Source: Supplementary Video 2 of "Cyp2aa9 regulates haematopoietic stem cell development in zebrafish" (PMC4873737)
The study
The authors inject zebrafish embryos with a morpholino that blocks translation of cyp2aa9 and ask whether this gene has a role in the development of haematopoietic stem cells (HSCs). In zebrafish, HSCs are known to arise from the ventral wall of the dorsal aorta at about 28 hours post fertilization (hpf).

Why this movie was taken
To follow HSCs live in an embryo injected with cyp2aa9 morpholino, for comparison with the control. The embryo is Tg(cmyb:GFP, kdrl:mCherryRas): green marks cmyb-expressing cells, including HSCs; red marks blood vessels. Single panel, lateral view of the trunk, anterior left, dorsal up. Confocal z-stacks every 10 min, from 26 to 30 hpf (4 h), at 28.5 °C. White arrowheads were added by the authors to point out HSCs of interest. No clock is visible in the frames seen. Scale bar 50 µm.

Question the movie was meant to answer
In an embryo injected with cyp2aa9 morpholino, how many green cells are seen at the ventral wall of the dorsal aorta, and what do they do over these hours?

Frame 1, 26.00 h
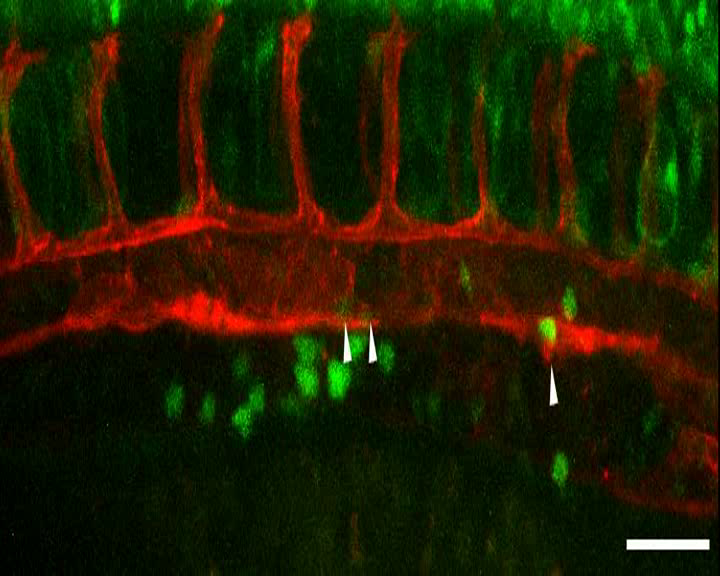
The dorsal aorta supplies both blood flow and the blood stem cells themselves. In zebrafish, some endothelial cells in its floor become haemogenic, switch on cmyb, then round up and leave basally into the tissue between aorta and vein (endothelial-to-haematopoietic transition), starting at about 28 hpf. A nascent HSC should therefore sit in the ventral wall carrying both kdrl:mCherry and cmyb:GFP. The morpholino blocks translation of cyp2aa9, so the movie tests whether such cells still appear and complete their exit.

At 26 h the vessel framework is in place: kdrl outlines a continuous aorta, and intersegmental vessels have grown up from its roof, so trunk endothelium has formed without obvious collapse. The aortic floor is sparsely occupied. The authors mark three candidates: two neighbouring cells with very faint GFP, perhaps just beginning cmyb expression, and a brighter, rounded cell farther toward the tail, where GFP overlaps the kdrl-labelled wall. They mark eleven in the control embryo at this age.

A dozen or so brighter GFP cells lie below the floor, most without detectable mCherry. The control has a similar row, also left unmarked, so these are probably a separate cmyb-expressing population. Multiciliated cells of the pronephric tubule are one candidate, since cmyb is listed among genes highly expressed in such cells (PMC11545745); primitive blood progenitors are another. The dorsal GFP is probably neural, and is not part of the HSC count.

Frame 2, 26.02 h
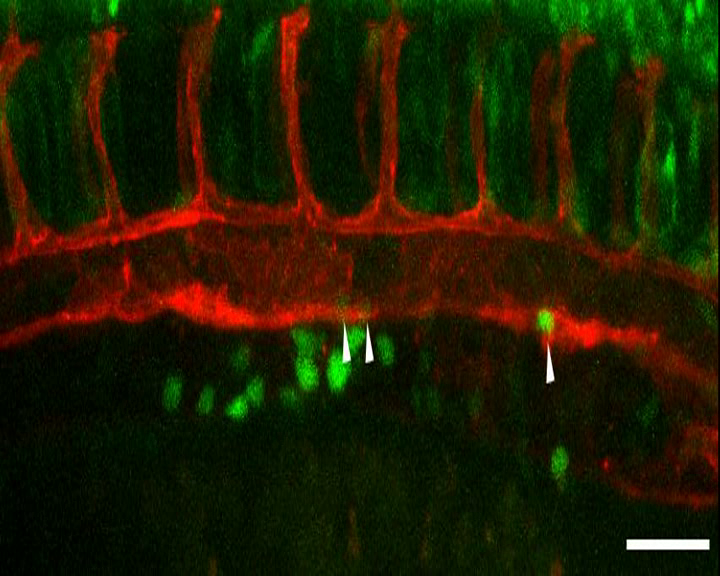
The marked cells have not begun to exit. The brighter candidate toward the tail is still rounded and embedded in the kdrl-labelled floor, and the two faint neighbours remain in the wall with no clear gain in GFP. Over one imaging step, that fits the known pace of endothelial-to-haematopoietic transition, in which bending and release take hours, so this says nothing yet about a morpholino effect.

Two GFP cells that lay within the aortic outline, one above the floor mid-trunk and one just above the tailward candidate, are no longer there. They were probably primitive blood cells in the lumen that were carried off by flow, since wall-anchored cells would not vanish so fast. Migration out of the imaged depth is another possibility. They should not be counted as HSCs lost from the floor.

The GFP cells below the aorta keep their arrangement, so they are resident in the tissue at this timescale rather than circulating, and no new cell has joined them from the wall.

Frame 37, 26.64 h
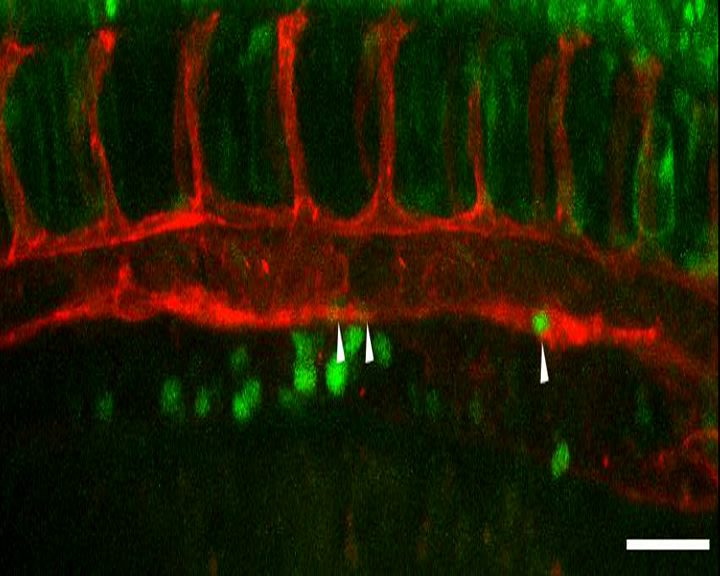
The three marked cells are still anchored in the aortic floor. The tailward one stays rounded with GFP overlapping the kdrl-labelled wall, and its two faint neighbours show no clear gain in GFP, so cmyb expression has not visibly risen in them. None bends out or drops below the wall. It is still before the usual onset of emergence at about 28 h, so this does not yet separate slow emergence from normal timing.

An elongated GFP cell appears inside the aorta just under its roof, then is gone by the next stack. It is most likely a blood cell passing or briefly lodging in the lumen, since a haemogenic cell would not arise and leave there so quickly. This supports the earlier view that such transient cells should not be counted as HSCs.

Beneath the aorta, one faint GFP cell has become visible at the head end of the row. No cell was seen leaving the floor near it, so it probably moved into the imaged depth or raised its cmyb expression.

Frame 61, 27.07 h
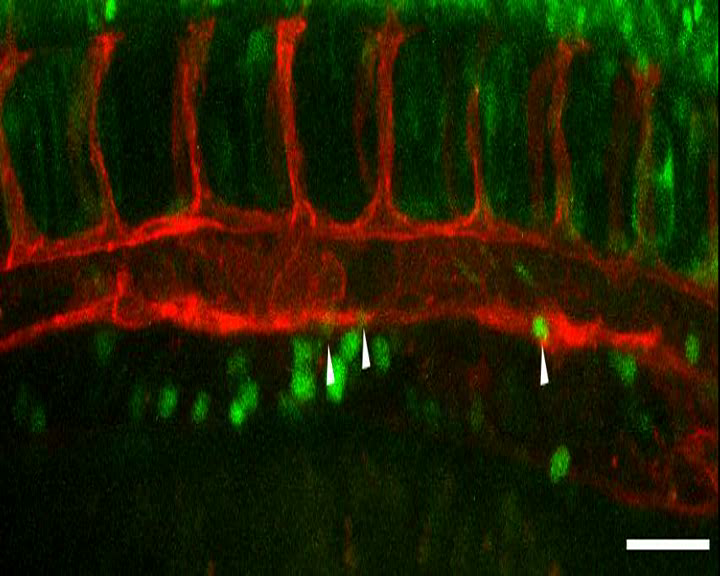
The headward faint candidate begins to bulge out of the aortic floor. At about 26.7 h its weak GFP was centred in the kdrl-labelled wall; by 26.9 h the GFP has become a compact body centred about 5 µm lower, on the wall's underside, and it has edged toward the head. Its middle neighbour stays level in the wall, so this is not a shift of the whole trunk. Basal bending of this kind is the expected early step of endothelial-to-haematopoietic transition, although the cell still touches the wall and its cmyb expression remains low. The tailward cell stays rounded, GFP-bright and set in the wall, so none has completed an exit.

Below the aorta, the GFP population is less static than I suggested: the main cluster stays put, but several cells newly appear toward both ends of the trunk. None was seen leaving the floor and none clearly carries mCherry. Toward the tail, the first to appear lay well below the wall, so they more likely migrated or drifted into the imaged volume, perhaps within the vein, than emerged nearby.

Inside the aorta, one elongated GFP cell lodges near the head end and then disappears, while fainter ones appear tailward, consistent with passing blood cells.

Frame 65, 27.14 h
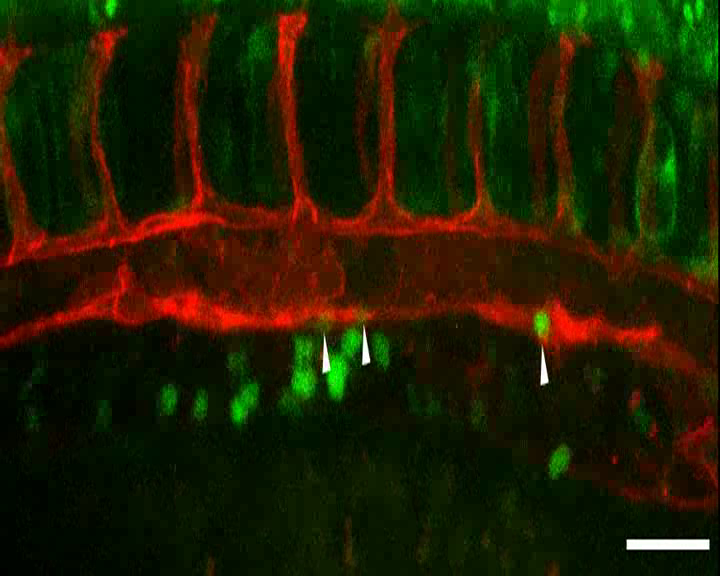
The headward faint candidate keeps its new, lower position, its weak GFP still bulging from the underside of the aortic floor, so its sinking was not a single-stack flicker. It remains in contact with the wall and has drifted a little farther toward the head. The middle cell stays level and barely GFP-positive, and the tailward one is still rounded and overlaps the kdrl-labelled wall. The candidate count stays at three, with one apparently bending out and none released.

Below the aorta, the central cluster and the bright cell deep toward the tail keep their places. By contrast, the cell just under the floor at the head end and two near the floor toward the tail are gone, as are the faint cells inside the aorta. So several of the cells I described as newly appearing at both ends were short-lived visitors, not lasting additions. Flow through the aorta or the underlying vein probably carried them off, though movement out of the imaged depth is possible. Their loss says nothing about HSC death or a morpholino effect.

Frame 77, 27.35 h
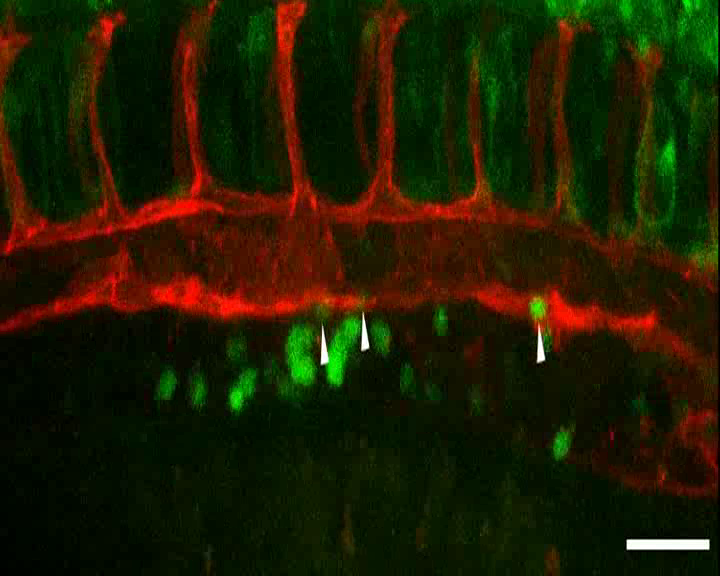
The headward faint candidate has sunk further and now lies mostly beneath the aortic floor. Its GFP is centred about 6 µm below the middle of the kdrl-labelled wall, as a small round body that still touches the wall above it, and the signal left at wall level is falling. The middle candidate beside it has not dropped, so this looks like one cell bending out basally, the first clear step toward exit in this embryo. The tailward cell looks rounder but stays within the wall. The whole trunk shifts dorsally together, from growth or drift, so that movement is not cell migration.

Below the wall, a GFP cell appears in the latest stack just under the floor, between the middle and tailward candidates. The floor above it carried no GFP-positive cell in the preceding stack, so it more likely moved in beneath the aorta than emerged there. Whether it stays will help separate a resident from another transient visitor. Another faint cell shows just below the tailward candidate, which itself has not left.

In the central cluster, two stacked cells now nearly merge in outline, probably by moving closer or overlapping in depth. Two faint cells at the head end are lost from view, again suggesting turnover outside the wall.

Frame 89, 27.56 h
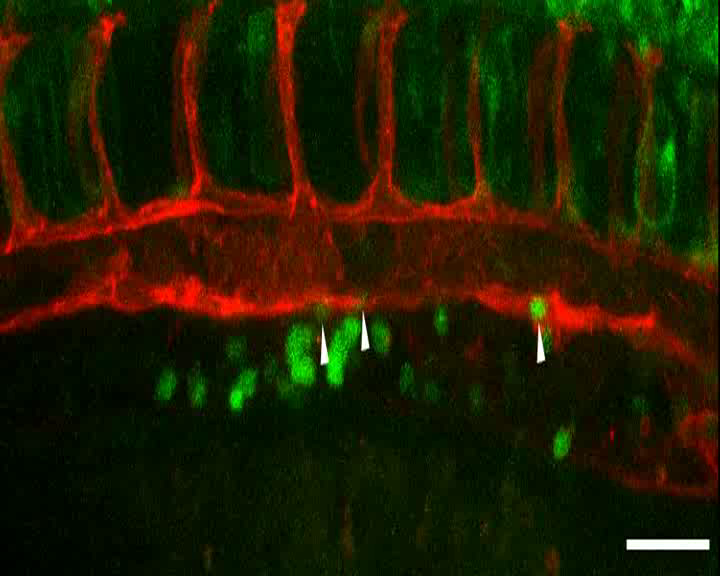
Nothing moves in this interval: the bulging headward candidate, its faint middle neighbour, the rounded tailward cell and every GFP cell beneath the aorta match the 27.35 h view in position and shape, so this is almost certainly the same stack still on show. It adds no independent time point.

The headward cell's position mostly below the wall is therefore neither strengthened nor shown to have paused. Nor can the stillness tell whether the GFP cell just under the floor between the middle and tailward candidates, or the faint one below the tailward candidate, is lodged in the tissue or merely passing. The count stays at three marked cells, one of them apparently part-way out, just before the usual onset of emergence at 28 h.

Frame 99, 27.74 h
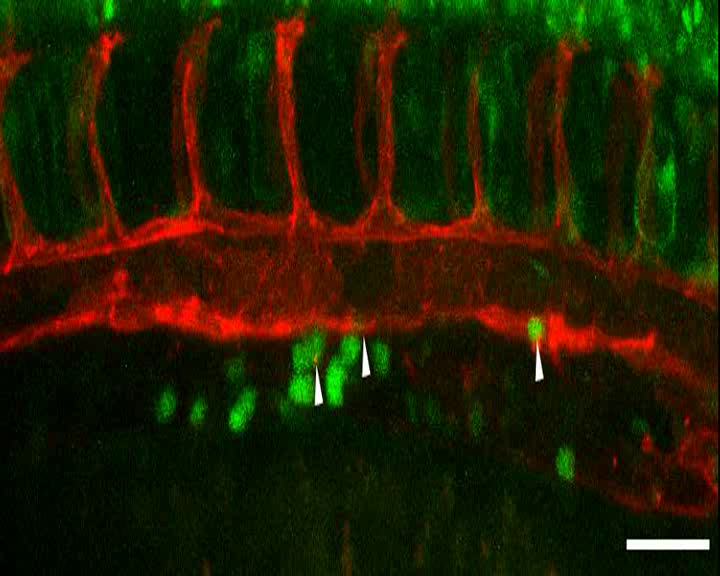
The headward faint candidate has now largely left the aortic floor. Its weak GFP, which bulged from the wall's underside in the stack before, is nearly gone at wall level, and GFP reaches from just under the floor down into the top of the central cluster, where the authors now place their arrowhead. The earlier sinking followed by an emptying wall site fits basal exit. The cell's new position is less certain: the GFP below is clearly brighter than the cell was in the wall, a rise too quick for new reporter alone, so a change of depth or overlap with the bright neighbour probably contributes. The small mCherry-positive speck at the arrowhead, about 20 µm below the wall, is no proof of wall origin, because one has occupied that gap since 26 h, before the cell arrived.

The tailward cell stays rounded in the kdrl-labelled floor, and the middle candidate remains barely GFP-positive there.

The GFP cells just under the floor headward of and below the tailward candidate are gone, so they were probably transient visitors. A faint GFP cell now lies inside the aorta, probably a blood cell. The whole trunk has shifted ventrally, which is not cell migration.

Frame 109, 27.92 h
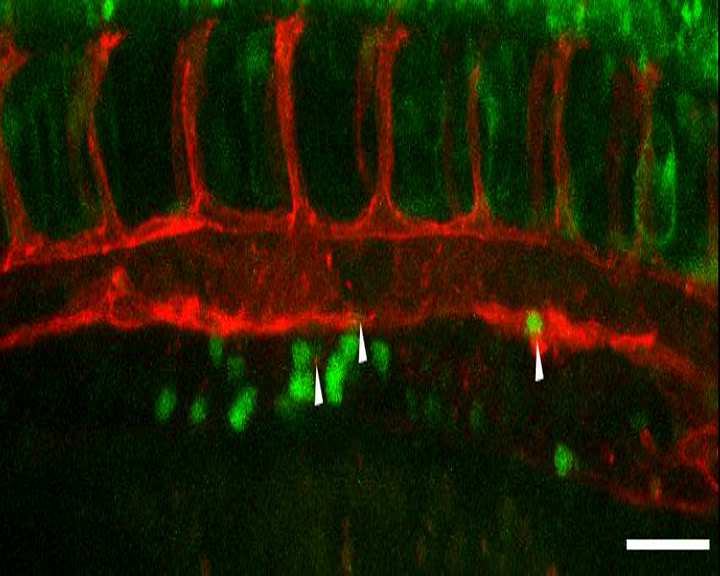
The headward candidate's place in the aortic floor is now empty, with GFP there down to the level of the bare wall, which supports its having left. Where it went is unclear. The GFP that bridged the floor and the central cluster is gone one stack later, leaving a gap under the wall. The authors' arrowhead still marks the long-standing mCherry-positive speck beside the cluster, with little GFP of its own. A released HSC could have dimmed or moved in depth, or the bridge may have been partly another passing GFP cell.

The tailward candidate remains round and GFP-bright in the floor. kdrl-labelled material now shows more clearly beneath it, so it has not separated basally. The middle candidate is still only faintly GFP-positive within the wall.

Turnover continues elsewhere: a GFP cell appears just below the floor headward of the cluster, where the wall showed no GFP-positive precursor, and the one inside the aorta is gone, probably carried off by flow. Close to 28 h, two candidates clearly remain in the wall, one has probably left it, and no free HSC has been followed.

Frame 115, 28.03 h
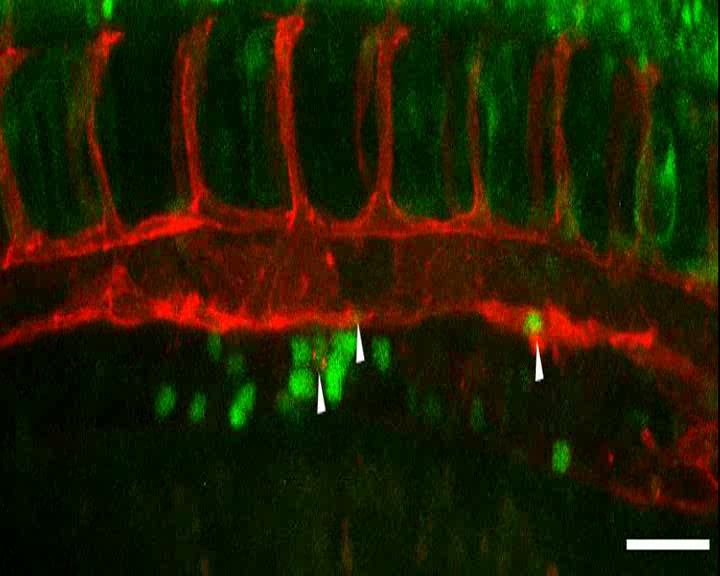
The case that the headward faint cell survives outside the wall recovers somewhat. A GFP-positive body again lies about 10 µm under the aortic floor, between the two bright columns of the central cluster and below the wall site that emptied, so the gap at 27.92 h may have been a shift in depth. A second mCherry-positive speck now shows beside the older one. Because the older speck sat in this gap long before the cell, only the new one could be membrane brought from the wall, and neither outlines a rounded cell. It could be internalised membrane, or a fragment of a failing cell. In pten-deficient zebrafish, about half of the emerging cells fail to detach and disintegrate (PMC8049872), but one stack cannot show that here.

The tailward candidate stays rounded in the floor, and the middle one stays faint in the wall. The GFP cell below the floor headward of the cluster is present in a second stack, so it is not an immediate transient. At 28 h, one candidate has probably left the wall, but its identity below it is unproven.

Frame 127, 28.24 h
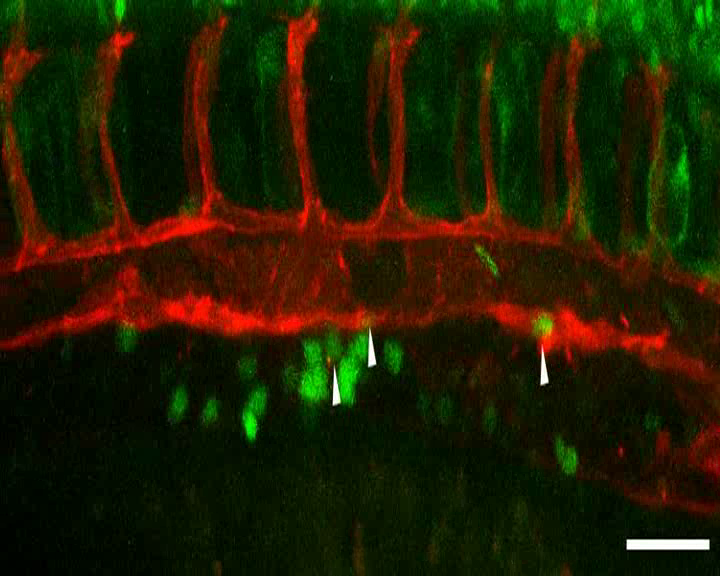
The headward candidate now looks more like an intact cell that has left the aortic floor. The GFP-positive body between the bright columns of the cluster is fuller and better outlined, about 10 µm beneath the wall, and the wall site above it remains empty. Only one mCherry-positive speck is distinct, near the body's lower edge, where one has been since the start. A bursting cell should lose GFP and scatter its membrane label, so fragmentation becomes less likely. No mCherry outline or link to the wall is visible, so exit remains a probable reading.

The other two candidates have not advanced: the tailward one is still rounded in the floor, and the middle one is barely GFP-positive.

The GFP cell just below the floor headward of the cluster is gone after two stacks, so it was a short-lived visitor. Another appears farther headward under the wall, too far for crawling between stacks, and an elongated GFP cell, probably a blood cell, lies inside the aorta. In the row above the yolk, one bright resident cell starts to slide ventrally away from its partner. The trunk's tailward shift is not migration.

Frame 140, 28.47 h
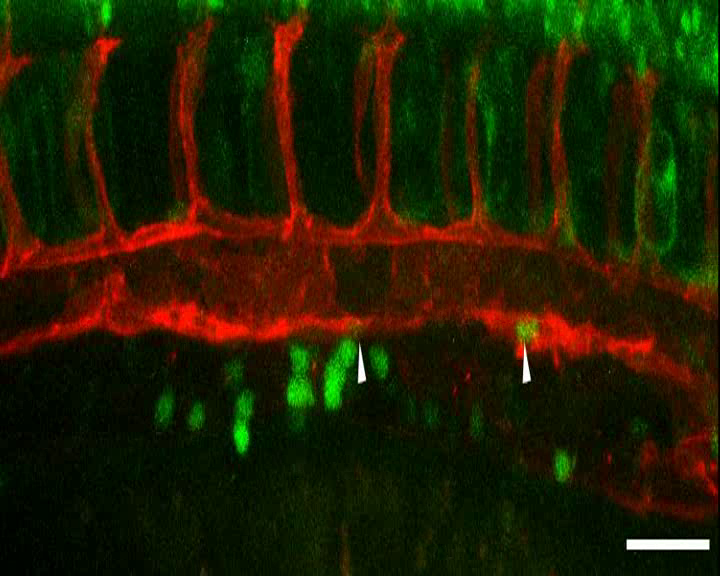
The headward candidate is lost from view, so the count of marked cells falls to two. Between one stack and the next, the GFP-positive body under the aortic floor disappears while the bright columns on either side stay, and no GFP returns to its old place in the wall. The authors drop their arrowhead. The mCherry-positive speck in the gap predates the cell, so it is not evidence of a remnant. The departure from the wall still stands, but survival as a released HSC is now unsupported. The cell may have died, as emerging cells do in pten-deficient embryos (PMC8049872), but no spray of debris is seen. It could equally have moved out of depth or entered the vein, or the GFP below the wall may have belonged to a passing cell.

The tailward candidate remains in the kdrl-labelled floor, its GFP somewhat dimmer and patchier. One stack cannot distinguish falling expression from a focus change. The middle candidate is still barely GFP-positive in the wall.

The elongated cell inside the aorta and the newcomer under the floor at the head end are also gone, continuing the earlier turnover. The whole trunk's headward shift is not migration.

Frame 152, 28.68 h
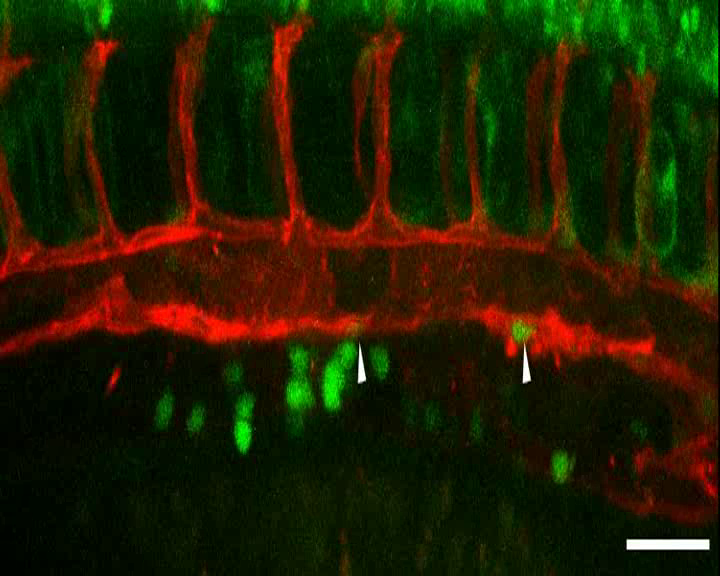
The aortic floor still holds its two remaining marked cells, and neither exits by about 28.7 h. The tailward cell has shifted a few micrometres headward within the kdrl-labelled wall, and its GFP patch looks smaller. A compact mCherry-positive knob now shows just below and headward of it. The cell or its neighbours may be remodelling the wall, as happens when a haemogenic cell rounds up, but the GFP has not dropped below the floor. The middle candidate remains barely GFP-positive, with no sign of rising cmyb expression.

The lost headward candidate does not reappear between the cluster's bright columns, so a brief dip in focus becomes a weaker explanation, although its fate stays unresolved.

Two slender mCherry-positive, GFP-negative bodies appear, one below the floor toward the head and one inside the aorta near its roof. Lacking GFP, neither counts as an HSC; they are probably cells or membrane fragments carried by flow. The resident GFP cells below keep their places.

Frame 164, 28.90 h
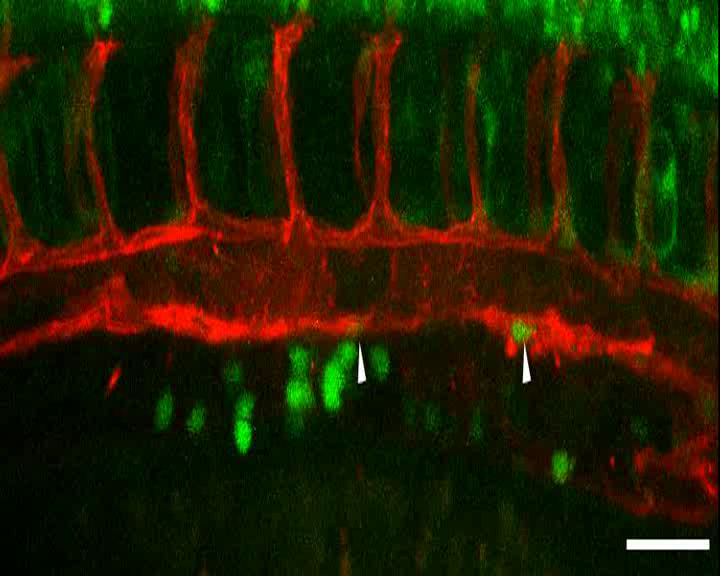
The aortic floor shows no change: both remaining candidates stay in place and neither begins to exit. The tailward cell keeps its small GFP patch within the kdrl-labelled wall, with the mCherry-positive knob still just below and headward of it, so the remodelling I suggested has not visibly advanced. The middle candidate remains barely GFP-positive, no new GFP cell appears in the wall, and the lost headward candidate does not return.

The GFP cells beneath the aorta and the two slender mCherry-positive bodies also hold exactly the same positions. Bodies carried by flow should have moved, but even fine detail matches throughout, so these are probably repeated views of one stack. The stillness therefore tests neither whether those bodies are lodged nor whether the candidates have stalled, and it adds no evidence for a morpholino effect.

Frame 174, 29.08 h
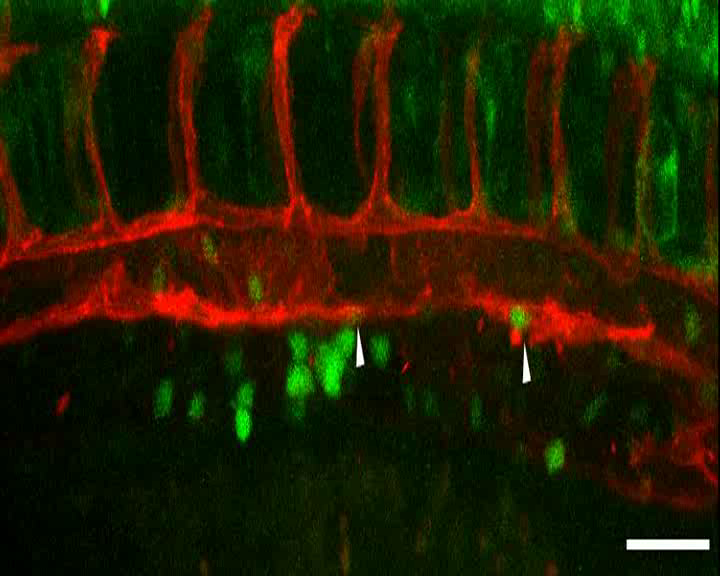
The aortic floor again releases no cell: both marked candidates stay in the wall. The tailward cell's GFP patch looks slightly more compact and distinct, but the mCherry-positive knob still lies beneath it, so it has not separated basally. The middle candidate remains barely GFP-positive. Between the two, the floor raises a short kdrl-positive projection into the lumen, probably local endothelial remodelling.

Inside the aorta, three faint GFP cells appear toward the head and one toward the tail, all in a single step. They lie on the luminal side, opposite to basal exit, so they are probably blood cells.

In the central cluster, the tailward column widens into the gap where the headward candidate was lost, beside the long-standing mCherry speck. That could be the candidate returning, or a bright neighbour changing shape or moving.

The slender mCherry-positive body below the floor now lies about 30 µm farther headward and 20 µm deeper, and the one inside the aorta is gone, so neither was firmly lodged, unless a different body replaced the first.

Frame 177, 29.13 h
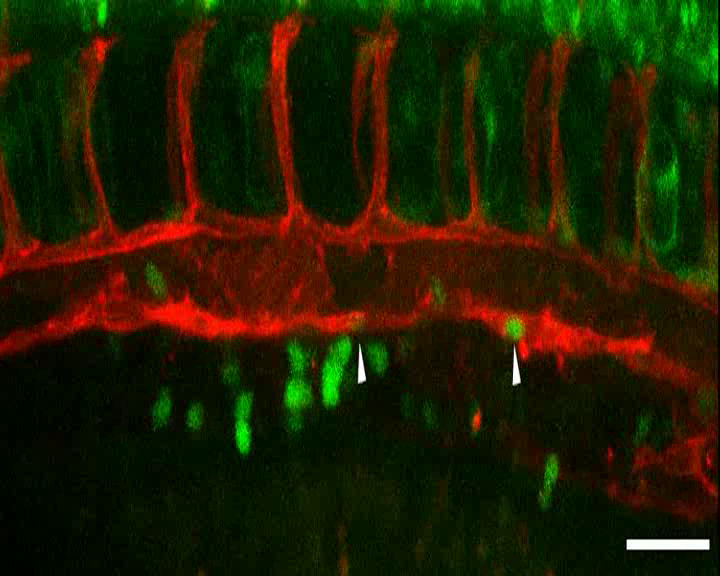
The tailward candidate is rounder and more sharply defined in the aortic floor, its GFP clearer against the kdrl-labelled wall. The mCherry-positive knob that lay beneath it now sits to its tailward side, so its underside looks less covered. This may be preparation for basal exit, but the cell has sunk no farther than the trunk as a whole, so it has not left. The middle candidate stays barely GFP-positive.

In the central cluster, the tailward column narrows and the gap reopens around the same mCherry speck. The widening I suggested might be the lost candidate returning was therefore brief, probably a passing cell or a neighbour's shape change.

Inside the aorta, only one GFP cell remains headward and another appears beside the luminal projection, fitting blood-cell turnover. Far below the floor, mCherry now coincides with a faint GFP cell. With no exit seen above it, chance overlap or a drifting cell is likelier than a new HSC. The deep tailward GFP cell is longer, perhaps stretched by movement or flow.

